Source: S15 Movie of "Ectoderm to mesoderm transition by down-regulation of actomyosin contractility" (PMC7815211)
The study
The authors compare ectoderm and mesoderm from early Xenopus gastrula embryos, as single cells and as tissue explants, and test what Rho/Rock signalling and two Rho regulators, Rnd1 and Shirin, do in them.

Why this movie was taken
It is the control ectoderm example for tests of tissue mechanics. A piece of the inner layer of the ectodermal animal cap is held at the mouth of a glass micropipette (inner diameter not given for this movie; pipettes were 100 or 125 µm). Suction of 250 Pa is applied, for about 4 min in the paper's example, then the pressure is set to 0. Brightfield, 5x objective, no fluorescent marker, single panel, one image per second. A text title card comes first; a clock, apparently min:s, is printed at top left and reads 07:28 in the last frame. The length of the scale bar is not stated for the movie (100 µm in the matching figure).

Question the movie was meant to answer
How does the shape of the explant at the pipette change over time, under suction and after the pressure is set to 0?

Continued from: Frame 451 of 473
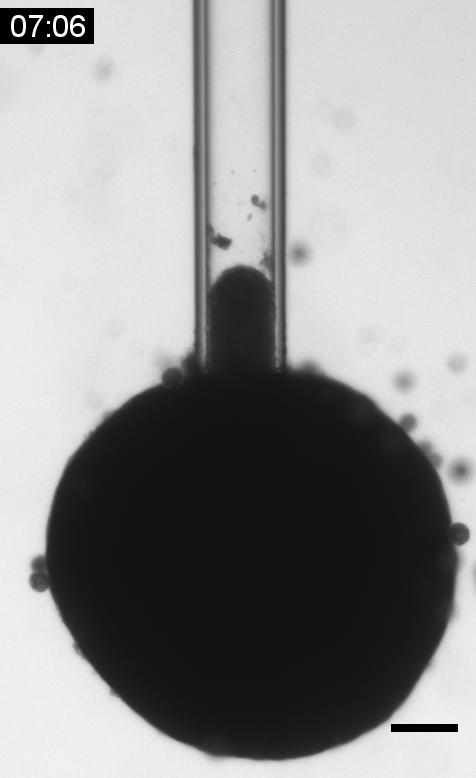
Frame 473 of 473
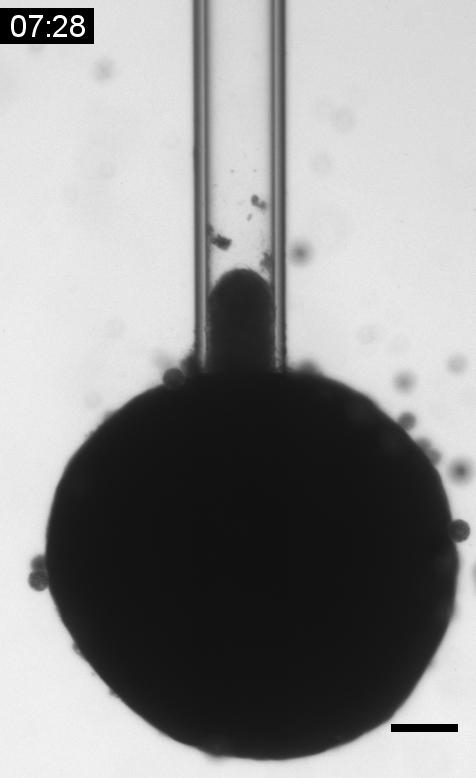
The ectoderm is still withdrawing at almost the same slow pace when the recording ends. The tongue's front falls back by about 0.05 inner diameters in 22 s while the far pole stays put, so this is true shortening. The smooth dome and absence of slowing support surface tension as the main remaining drive, limited by tissue viscosity and friction at the glass.

Cells attached to one shoulder and flank shift slightly toward the rim again while the tongue retreats, which fits minor surface reshaping or slight turning.

About 3.5 min after recoil began, the tongue has gone from about 2.8 to 1.5 diameters, so just over half of its length remains. This control ectoderm therefore behaves viscoelastically: fast entry, slow creep, partial quick recoil, then slow retraction. Slippage or neighbour exchange probably dissipated the unrecovered strain, but the opaque tissue hides it. Full recovery is neither shown nor excluded.

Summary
Deep ectoderm cells, joined by adhesion and tensed by actomyosin cortices, form a mass with an effective surface tension. Before entry (00:00) the visible part is nearly round. Between 00:04 and 00:07 a tongue enters the pipette to about 1.8 inner diameters, too fast for much neighbour exchange; cell stretching and slippage probably dominate. It slows by 00:15, then slips back by about 0.1 until 00:48 while gaps open along the glass and both shoulders flatten. It next creeps at a nearly constant rate as the gaps close, as expected of viscous flow, slows from about 03:35 and almost stops at about 2.8. The front begins to fall back at 03:55 and recoils clearly at 03:56, probably when pressure is set to 0. Retreat is quick at first, probably returning stored elastic strain, then slow, probably driven by surface tension against tissue viscosity and glass friction. The tongue reaches about 2.0 by 04:43 and 1.5 by 07:28. The ectoderm thus behaves viscoelastically, although the opaque, yolky tissue hides what individual cells do.

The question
Under suction the explant forms a tongue that enters within seconds (frames 30 to 32), hesitates (55), then lengthens to about 2.8 inner diameters (109 to 249). Recoil is clear at frame 261. The tongue shortens to about 2.3 by frame 277, 2.0 by 308 and 1.5 by 473. Its front loses its cell-sized bulges already under suction (by 109) and rounds into a steeper dome after release. The explant outside stays roughly round, apart from passing flattening of its shoulders.

The movie answers the shape question clearly up to 07:28, but only partly overall: the pressure change is unmarked, so its timing is inferred, and full recovery is not reached. Surface tension and viscosity would need the bore size, a pressure record and a mechanical model, and one explant shows nothing about variability.

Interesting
1. The front's separately bulging cells (frames 31 to 55) merge into one convex surface by frame 109, while suction still acts; after release it becomes a steeper dome (333, 473) and leaves fragments at the walls. Cells may compact as adhesion reforms, or damaged and loose cells may be shed. The change is clear, its cause uncertain. Membrane-labelled surface cells, with C-cadherin knockdown or Rock inhibition, would test this.

2. Entry gains about 1.8 diameters within three seconds, yet only about 1.3 are lost in 3.5 minutes. Rapid slippage may make strain permanent, or friction may delay recovery; in other work, cell spheroids withdrew slowly from glass pipettes but within tens of seconds from microfluidic channels (PMC10045894). The asymmetry is clear; the mechanism is moderately uncertain. Repeated brief pulls of different lengths, coated pipettes and sparsely labelled cells imaged near the glass could separate these.

3. The front slips back between about 00:20 and 00:48, before the release, while the explant moves toward the pipette and gaps open at the walls. The companion mesoderm movie shows no such slip. This could be a contractile reaction to stretch, peeling from the glass, uneven grip or fluctuating suction; aspirated tissue in intact Xenopus gastrulae showed no load-induced contraction (PMC3011006). Confidence in any cause is low. Logging pressure, imaging myosin and calcium, and repeating with blebbistatin would distinguish them.

